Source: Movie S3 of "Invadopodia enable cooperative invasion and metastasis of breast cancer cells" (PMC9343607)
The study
The authors mix two isogenic mouse breast cancer lines, 4T1 (metastatic) and 67NR (forms tumours but does not metastasise), in 3D spheroids, and study how the two behave together in surrounding matrix.

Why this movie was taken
To follow individual 4T1 cells inside a living mixed spheroid (made at 1 4T1 to 50 67NR) embedded in collagen I, treated with DMSO as the vehicle control. Grey signal is mScarlet, carried only by 4T1 cells; 67NR-GFP cells are present but not shown. Confocal imaging, 10X objective. Three panels show the same spheroid: "All tracks", one "Edge track" (cyan) and one "Core track" (red); in the left panel, circles and coloured lines mark tracked cells. A track is called edge if it starts within 30 µm of the spheroid-collagen interface, otherwise core. The written legend gives the middle and right panels in the opposite order to the on-screen labels. Clock in hh:mm, 00:00 to 44:40; the paper's recordings begin about 10 h after embedding. The legend gives a 100 µm scale bar.

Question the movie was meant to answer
How do 4T1 cells move within the spheroid over time, and does this depend on where they start?

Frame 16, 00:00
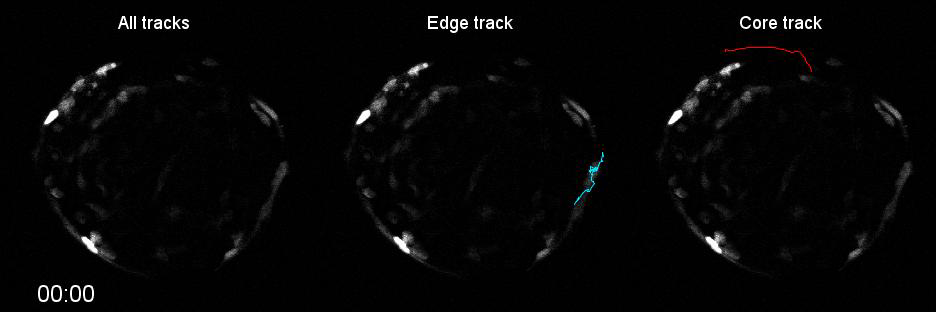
This is a small mixed tumour: a compact ball of mostly non-metastatic 67NR cells, unseen here, with about one metastatic 4T1 cell per fifty, enclosed in collagen I. Cells in such a spheroid are held together by cadherin-based contacts and move by actomyosin-driven crawling, exchanging neighbours as they go. At the surface they also meet collagen, which they can grip through integrins and, in invasive cells, remodel or degrade with proteases. The experiment asks whether 4T1 cells travel between core and edge, and whether cells starting at the edge stay there; DMSO provides the untreated baseline.

About 10 h after embedding, the spheroid is still rounded, and no 4T1 strand clearly extends into the collagen. Many 4T1 cells already lie along the interface, several flattened and stretched parallel to it, as if spread against the matrix boundary. Others sit deeper and look fainter, some elongated. The rim may therefore already be enriched in 4T1 cells, but light scattering in the dense core and uneven mScarlet expression could exaggerate this. The two example paths are drawn in full from the start, so they preview movement rather than show it. The core path extends beyond the present border, so that border probably moves outward later, through growth or invasion.

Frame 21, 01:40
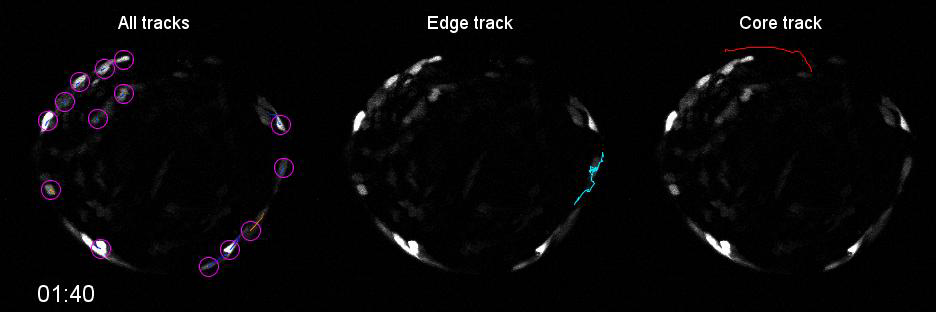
The 4T1 cells at the rim are already motile, and they move along the spheroid-collagen interface rather than across it. At the upper left, a thin process lengthens along the boundary over the first hour or so. By 01:40 a compact mScarlet-bright body sits at its far end and is tracked separately, while the original body stays put. This is probably a second cell that slid out from its neighbour, though a cell entering the focal plane could look similar. The brightest cell nearby stretches along the rim and then shortens again, so not every protrusion leads to net movement. On the opposite side, rim cells shift by roughly a cell length along the curve.

Such gliding probably reflects actin-driven protrusion with integrin grip on collagen, while cadherin contacts hold the cells to the spheroid. The two tracked deeper cells barely move, perhaps because packed 67NR neighbours confine them, but under two hours is too short to call this a core-edge difference. No 4T1 cell has clearly invaded the matrix.

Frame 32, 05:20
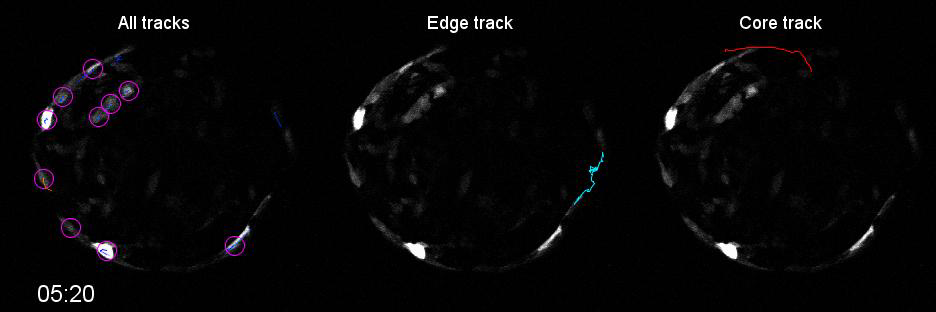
The 4T1 cells at the rim keep patrolling the interface, mostly by extending and retracting along it, and only some of this becomes net travel. The bright upper-left cell sends a thin process along the boundary around 03:00 and again at 04:00, then withdraws it and stays put. The bright lower-left cell stretches, then compacts by 04:40. Between them, a dimmer cell is rounded until about 04:00, then develops a tapered front along the rim and shifts that way, suggesting it has polarised. On the lower right, two tracked signals converge into one long, stretched cell or a tightly apposed pair.

Protrusions probably fail when the front grips collagen weakly or the rear stays anchored to neighbours. Two right-hand rim cells fade, most likely gliding over the curved surface out of the focal plane rather than dying.

Three tracked deeper cells, elongated parallel to the rim, barely shift over nearly four hours, which strengthens the hint of confinement. No 4T1 cell has clearly entered the collagen.

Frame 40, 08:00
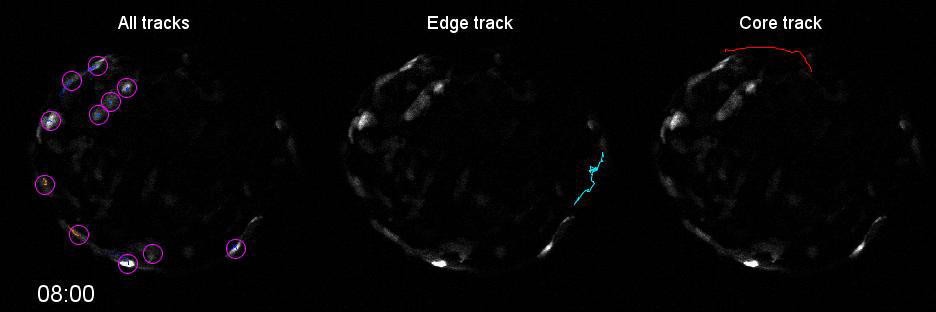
The rim 4T1 cells now turn some of their stretching into real travel, still along the interface. The bright lower-left cell elongates by 06:20, slides along the boundary, then draws in its rear and is compact by 07:40, about a cell length or more from its start. This looks like a full crawl cycle: front extension, then probably myosin-driven rear release. A dimmer neighbour follows more slowly in the same direction, while an upper-left cell travels the opposite way around the rim, so the spheroid is not simply rotating.

Other cells lack persistence. The cell that seemed to polarise earlier slips back slightly, and the bright upper-left cell holds its place as a dimmer extension, or a second cell, lengthens beside it and shortens again. The stretched lower-right signal separates into two parts, favouring an apposed pair.

The deeper tracked signals hardly move; two share one continuous elongated body, so they may be fewer than three cells. No collagen invasion is evident.

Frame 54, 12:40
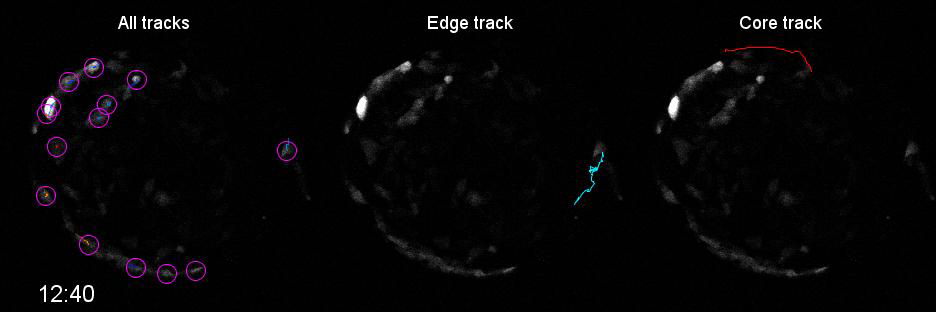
The 4T1 cells still move mainly along the interface, but on the right one now appears to leave it. A forked signal there loses its connection: the outer prong, thin and dim, separates from the rim cell by about 11:00. By 12:40 it slants away from the line of rim cells, its tip about a cell length outside. This is probably a stretched cell entering the collagen, where integrin grip on fibres could draw out such a spindle; a long process whose body lies out of focus remains possible.

Inside, the leading tip of the elongated inner body, nearly stationary since the start, separates from about 11:00 and shifts roughly a cell width, mostly parallel to the rim. This supports at least two cells there, and suggests that packing slows deeper cells without locking them in place.

At the upper left, the bright cell extends along the boundary from 09:40, stretches fully by 11:00, then compacts by 12:40 slightly further along, although a second track on it could mean a closely apposed partner. Two lower-left cells creep the opposite way around the rim. The bright lower cells fade, probably by leaving the focal plane.

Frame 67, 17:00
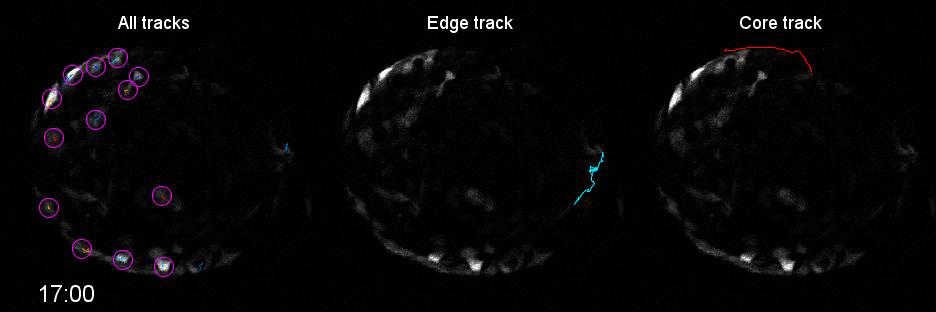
A 4T1 cell now lies outside the spheroid. The strand that separated on the right slides further out and away from the rim cells, and by 16:00–17:00 it is a compact signal more than a cell length beyond them, partly cut off by the image edge. Outward shift of the whole signal, with a dark gap behind it, fits single-cell entry into collagen better than a lengthening process. Its former neighbour stays at the rim and changes shape.

The bright upper-left signal resolves into two cells, supporting a closely apposed pair. It parts between about 15:00 and 15:40; one cell stays near the starting site while the other advances along the interface. Loosened contact plus crawling is enough to explain this, and no clear mitotic rounding is visible.

At the lower rim, a compact bright cell appears between 14:00 and 15:00, then dims as another brightens further along, which fits cells moving through the focal plane better than new mScarlet synthesis. Deeper, the advanced inner cell pauses, and by 17:00 a tapered body with a forked front points obliquely toward the rim. A newly tracked, more central signal changes shape with little travel.

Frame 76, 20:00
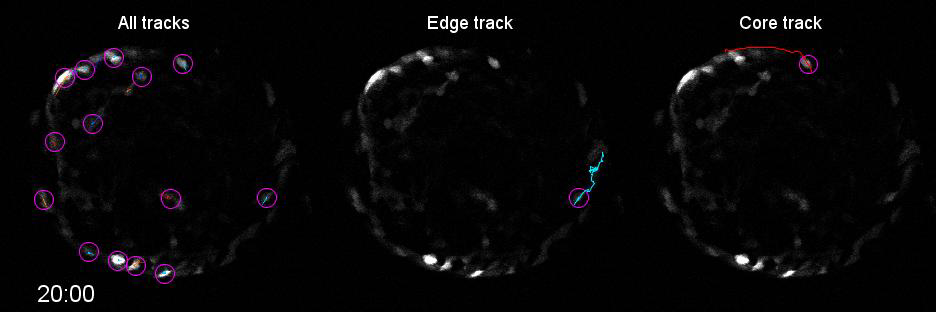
The 4T1 cells keep travelling along the interface, and the trailing cell of the upper-left pair now advances too. It elongates and slides by more than a cell length, mainly between 18:20 and 19:40, closing much of the gap. Their separation was therefore temporary, as expected if cells repeatedly release and renew contacts while crawling. The former leading cell dims and becomes hard to distinguish from its neighbours, so contact is clearer than any lasting adhesion.

The example core cell is first tracked at 18:00, inside the upper rim, then becomes brighter and more compact but shifts only slightly outward. Entry into better focus could explain the brightening; arrival at the edge is not yet shown. The edge example becomes tracked at 18:40, with little displacement so far.

A long, dim signal stretches along the left rim, probably flattened 4T1 cells sharing the boundary. At the lower rim, one bright cell rounds up by 19:00 without a clear division. More central cells move little. The cell out in the collagen has stopped advancing: it stays compact and almost in place from 17:20 to 20:00, so leaving the spheroid has not yet become sustained escape.

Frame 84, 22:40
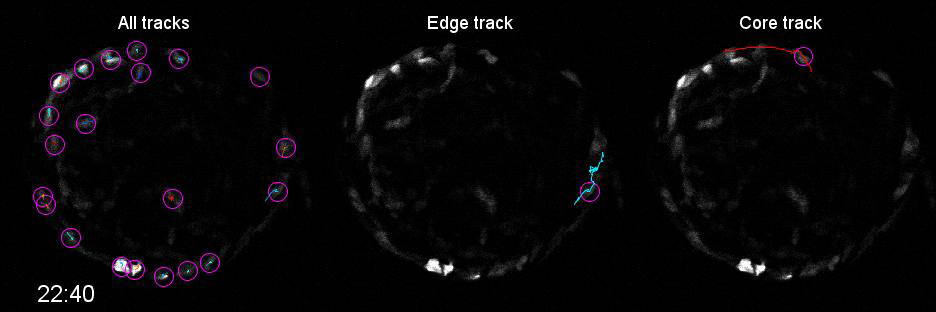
The 4T1 cell in the collagen now turns back. It stays compact until about 21:20, then from 22:00 stretches into a thin strand that by 22:40 reaches back toward the right rim along much the same line it took out. Cells can reuse the path they opened in collagen, or a rear still attached could pull them home; neither is shown here.

The example core cell drifts outward by about half a cell length and, by 22:40, lies just beneath or at the interface. The rest of its drawn path turns along the rim, so radial travel may soon give way to gliding. The edge example moves obliquely, about equally outward and along the rim, mainly after 21:00.

At the lower rim, two bright 4T1 cells close their gap and touch by 22:40; cadherin contact is plausible but not shown. The upper-left trailing cell slips back slightly, partly undoing its advance.

Deeper, the oblique cell stretches toward the rim with little net travel, an inner left cell edges outward, and the most central tracked signal merely jitters. Confinement may therefore ease near the rim, although slight spheroid expansion could add to the outward drift.

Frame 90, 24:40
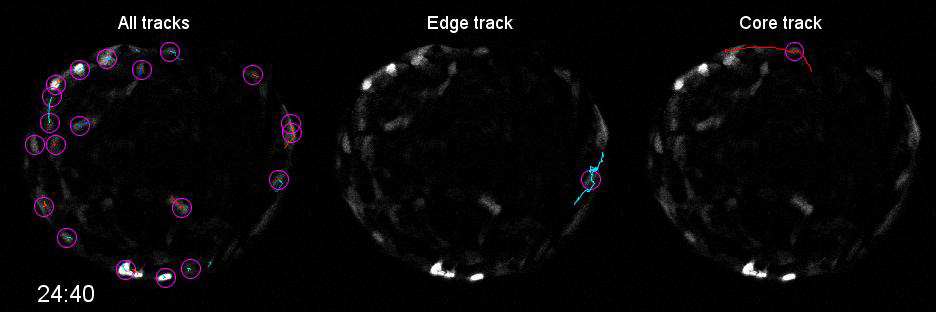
The 4T1 cell that had left the spheroid comes back to the right rim. Its strand shortens toward the spheroid between 23:00 and 23:40, brightens as it compacts against the outer face, and meets the rim neighbour by 24:00; two tracks there at 24:40 suggest that they remain separate cells. It recovers in about two hours the distance it took some six hours to cover on the way out, so return is faster than exit, perhaps along an already opened path. Contact with the spheroid may hold such cells back, but no adhesion is labelled.

The example core cell has reached the outer layer and begins to turn along the interface. It continues outward until about 24:00, then bears toward the upper left, though it has covered only about half a cell length. Grip on collagen could be starting to guide it, but the turn alone does not show this. The edge example glides along the boundary until about 23:20, then pauses.

On the left rim, one signal resolves into two positions that spread apart, from either a separating pair or an elongating cell. The most central signal brightens as two joined lobes that stay nearly in place, so it probably holds two apposed 4T1 cells.

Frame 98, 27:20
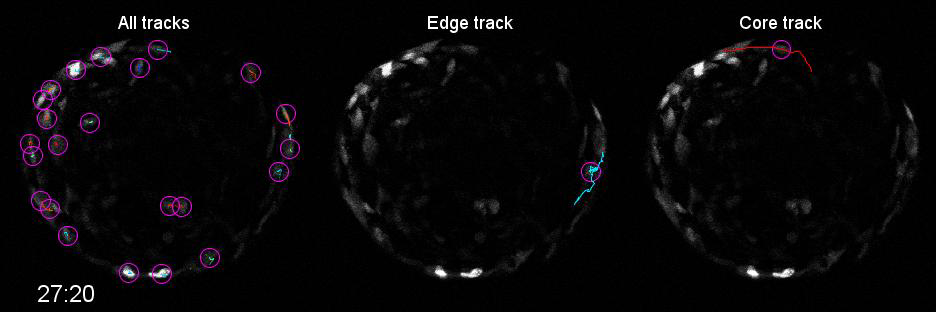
The 4T1 cells at the rim keep separating and gliding, and the example core cell is now among them. It follows the interface by over half a cell length, mostly after 26:20, so its path has changed from outward to tangential. That strengthens the idea that the boundary guides it, through collagen grip or simply because inward is crowded. The edge example shifts slightly along the rim, then stalls after about 26:20.

The two right-hand neighbours that met at 24:00 part in opposite directions: one stretches along the boundary while the other nears the edge example. So the cell returning from the collagen did not reattach for long, and contacts between 4T1 cells seem brief. A dim lower-right cell slides about a cell length by 25:40, then pauses.

The two lobes of the most central signal swing side by side by about 26:00, round up and are tracked separately from 27:00. Because both lobes were already present well before, two apposed cells rearranging explains this better than a division. No second 4T1 cell has followed the first into the collagen.

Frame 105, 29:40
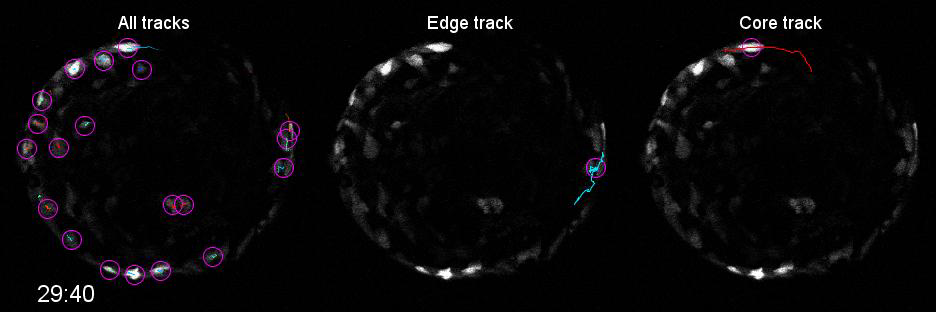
The example core cell now glides like an established rim cell, covering well over a cell length along the interface at a quickening pace after about 28:20. Its body stretches along the boundary by 29:00 and is shorter and brighter by 29:40, which fits front extension followed by rear retraction; better focus probably explains much of the mScarlet brightening. A cell that started in the core is therefore not confined there, and once at the rim it moves faster than it did on the way out.

On the right, the two 4T1 neighbours that parted earlier converge and touch again by 29:00, supporting repeated, reversible contact. The edge example shifts only slightly outward.

At the lower rim, one bright cell extends a dim part along the boundary, tracked separately by 29:20, while its main body nears its other neighbour. This could be a hidden partner emerging or a division. The two central bodies stay apposed and barely travel. No collagen invasion is evident.

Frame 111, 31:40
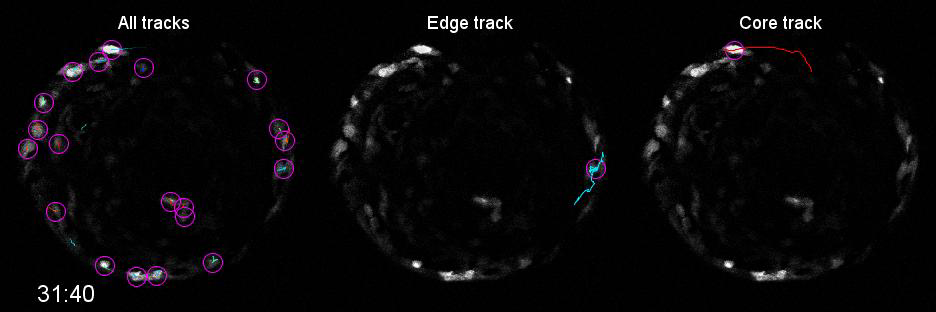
The example core cell keeps gliding along the rim through another crawl cycle. Its body lengthens ahead until about 30:40, then shortens by 31:40 after advancing most of a cell length, probably as actomyosin pulls in the rear. The edge example merely jitters, so a starting place at the edge does not by itself make a cell travel faster.

At the lower rim, one bright cell moves away along the boundary and rounds up while its two neighbours draw together. The right-hand pair overlaps, then separates again by 31:20, another sign of reversible contact.

Deeper, the central pair changes from rounded bodies to a stretched, hooked shape, with a third track by 31:40. This could be a protrusion or another cell emerging. A left-side cell drifts slightly inward, so movement is not only outward.

A small, bright 4T1 signal appears at the upper-right rim by 30:20 and briefly looks double; a cell entering focus, a rounded cell or dying fragments are all possible. No collagen invasion is evident.

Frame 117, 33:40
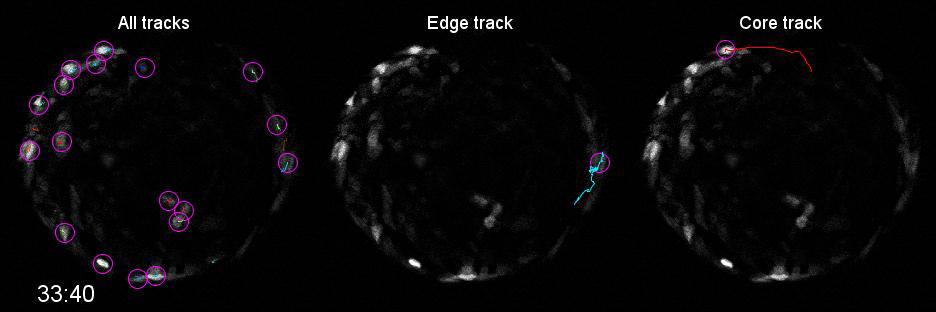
The example core cell slows after its run: it stays stretched along the boundary until about 33:00 and gains only about half a cell length by 33:40. Gliding thus comes in bursts, perhaps limited by neighbours ahead or by slow release of the rear. The edge example edges slightly outward along the rim, again with little net travel.

Other rim 4T1 cells rearrange. Near the upper left, one signal elongates by about 32:20 and resolves into two by 33:00, probably an apposed pair parting, since no mitotic rounding is clear. On the right, one of the previously paired cells slides toward the edge example, then can no longer be followed separately. The bright, rounded lower-left cell elongates after 33:00 almost in place, suggesting renewed spreading rather than division or death.

Deeper, the lower end of the central hook becomes brighter and more compact, favouring a separate cell over a protrusion, but the group barely travels. No collagen invasion is evident.

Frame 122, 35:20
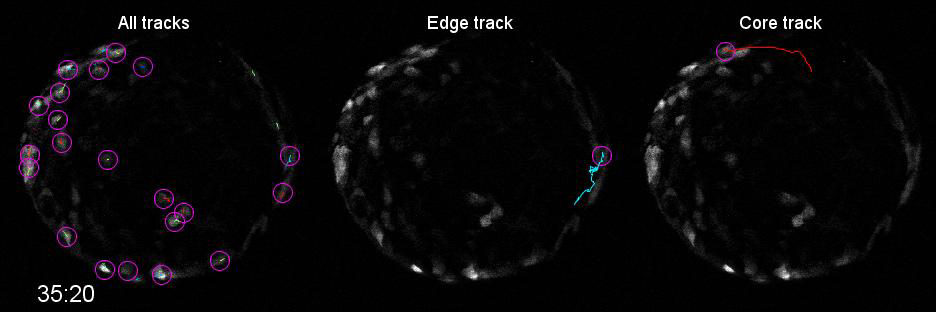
The example core 4T1 cell has stopped gliding. It stays at the upper-left rim and dims as a neighbouring signal just behind it brightens and is tracked separately from 34:20. Some of the long rear attributed to this cell at 33:40 may therefore have been another 4T1 cell, which weakens slow rear release as the reason it slowed. Crowding ahead remains plausible, since several 4T1 cells already occupy that stretch of rim.

The edge example creeps along the boundary, mostly after 35:00, again gaining little in this interval. On the left rim, a bright signal lengthens by 34:40 and resolves into two closely spaced bodies, more likely an apposed pair than a division, as no mitotic rounding is clear. Just inside the upper-left rim, another cell slides roughly half a cell length parallel to the boundary, so such movement may not require direct collagen contact.

The central group changes shape but barely travels, and no 4T1 body is seen outside the spheroid now.

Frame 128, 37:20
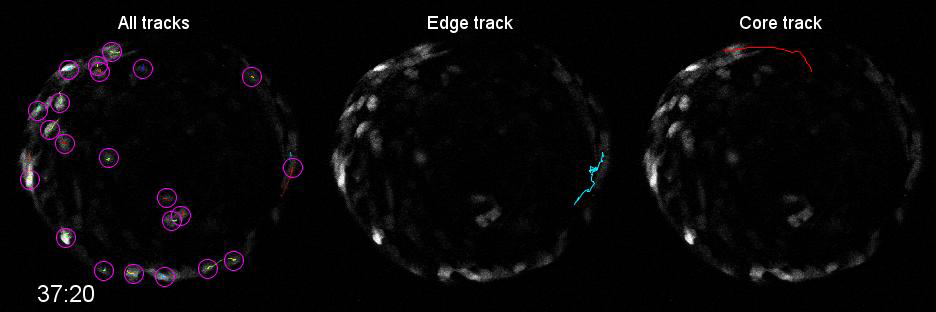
The rim 4T1 cells keep crowding together and parting along the interface, while both example paths end: the core path after 35:20 and the edge path after 36:00. Loss of tracking does not mean the cells stopped or died. On the right, a neighbour slides roughly a cell length along the boundary and meets the edge example by 36:00; only one tracked cell can then be followed, so overlap probably hides the second.

On the left rim, the lower body of the earlier pair moves further along the boundary by about 36:20, as the signal between them stretches and the upper body dims. Just inside it, an elongated cell drifts about half a cell length obliquely toward the rim, so some inner cells are still joining the outer layer. At the lower right, one signal resolves into two by 36:00; an apposed pair or a division could do this, and no mitotic rounding is evident.

The central group barely travels, and no collagen invasion is clear.

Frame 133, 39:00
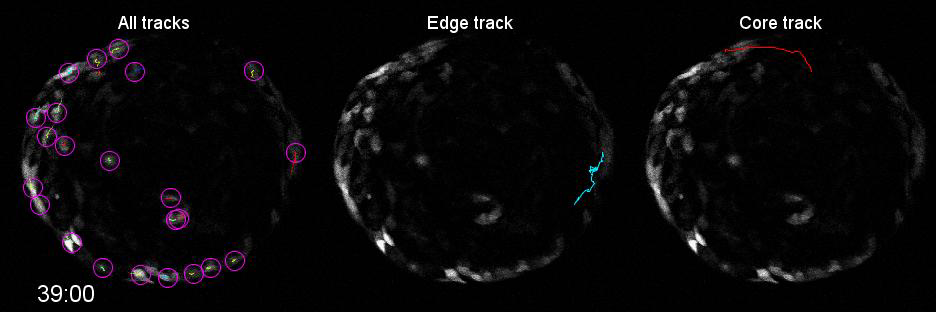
A bright 4T1 signal at the lower-left rim becomes two bodies, but probably not by division. It is compact at 38:00, gains a second lobe by 38:20, and by 39:00 forms two similarly bright, side-by-side bodies separated by a dark cleft. A dividing cell shares out the mScarlet it already has, yet here the combined signal roughly doubles, and both bodies are tapered from the start rather than round. A second 4T1 cell sliding into the focal plane explains this at least as well; without a chromosome marker, mitosis with a change of focus is not excluded.

Further up the left rim, another cell extends a long, tapered process along the boundary until 38:20. The process then thickens into a second tracked body, still joined to the first. This is probably a neighbour emerging, though cell contents moving into the protrusion could look similar.

The right-hand rim cell glides roughly half a cell length along the interface. Two members of the central group draw together into a continuous hook without travelling far, so deeper cells still mostly rearrange locally. No collagen invasion is clear.

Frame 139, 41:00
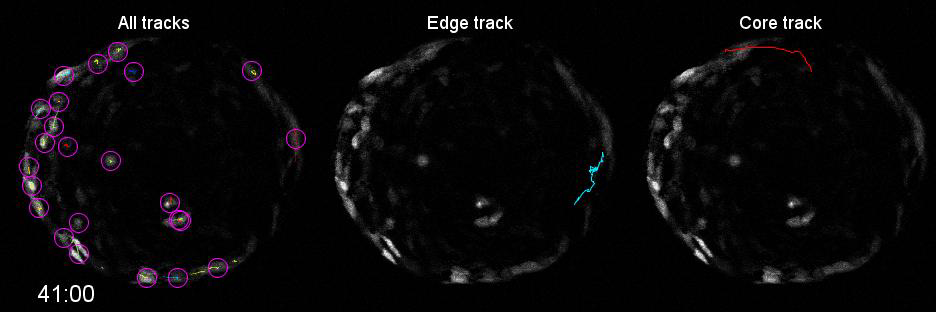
The paired 4T1 bodies at the lower-left rim stretch side by side as two cells. Both lengthen and taper along the boundary between 39:40 and 40:20, with the dark cleft still between them, then shift about half a cell length along the interface by 41:00. Two neighbours gliding together explain this as well as daughters respreading after division, and their summed mScarlet signal holds steady. One track circle covers both, so this path cannot show each cell's movement. Two dim signals tracked behind them at 41:00 are probably neighbours, as the inner one was already visible.

Further up the left rim, the joined bodies become distinct and a third is tracked by 40:40, favouring neighbours emerging over cell contents flowing into a process. Just inside, one cell slides nearly a cell length parallel to the rim. The right-hand rim cell glides early, then slows. Above it, 4T1 signal thickens into a long band along a stretch of rim that was sparse at the start, probably several flattened cells lying end to end.

The central hook's upper end becomes compact and bright, again suggesting separate cells, with little travel. No collagen invasion is clear.

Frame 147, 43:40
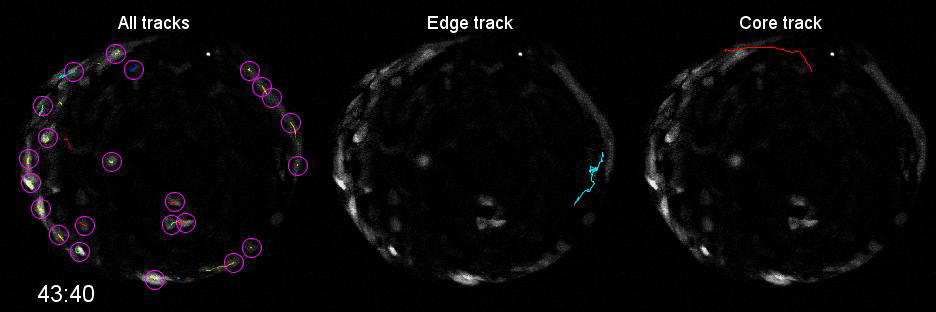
The 4T1 cells now line the upper-right rim as one continuous band: by 42:00 separate strands there have joined into a smooth layer following the boundary. Flattened cells have probably spread and slid together, though single outlines cannot be resolved. One tracked cell in it moves steadily along the interface by most of a cell length, and another is tracked behind it from 43:20.

The lower-left pair no longer reads as two cells. Both stay stretched with the cleft between them until about 42:20, then the outer one dims, and by 43:40 a single compact body remains. One cell probably slipped out of focus, which again favours two passing neighbours over a division. At the lower right, signal lengthens along the boundary and resolves into separately tracked bodies, probably neighbours spreading out.

The central hook opens: its two lower cells, previously overlapping, move apart from about 42:40, yet the group stays deep. A bright speck, much smaller than a cell, appears at the upper-right surface after 42:20, perhaps a cell fragment. No collagen invasion is clear.

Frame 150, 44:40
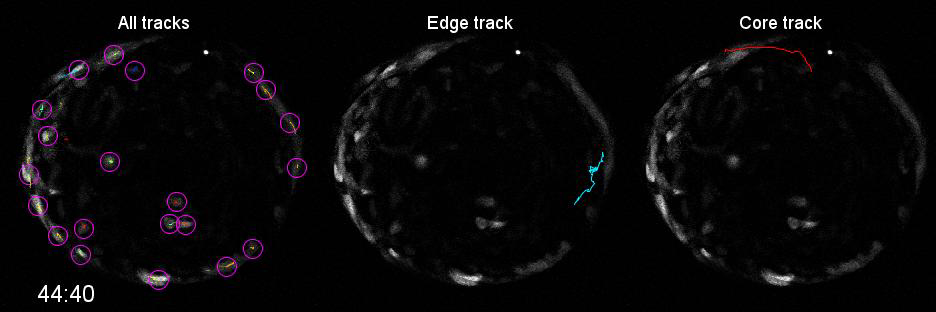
The rim 4T1 cells are still gliding and meeting along the interface as the recording ends. On the left rim, the brightest cell creeps about half a cell length along the boundary toward a dimmer neighbour until the two can no longer be tracked apart, so another reversible contact has probably formed. The upper-left cell advances slightly and becomes brighter and more compact, while a lower-right cell slides back along its recent path, showing again that direction is not fixed. The central group barely moves.

At the end, most tracked 4T1 cells lie in the outer layer and none is seen in the collagen; the one cell that went out earlier came back. The completed edge path now lies partly inside the rim, as expected from an outer radius that has grown by about a tenth, although drift could contribute. Overall, rim cells glide in bursts, deep cells mostly rearrange locally, and the core example shows that a cell can reach the edge and then glide there. One focal plane and one example of each kind cannot show how common that switch is.

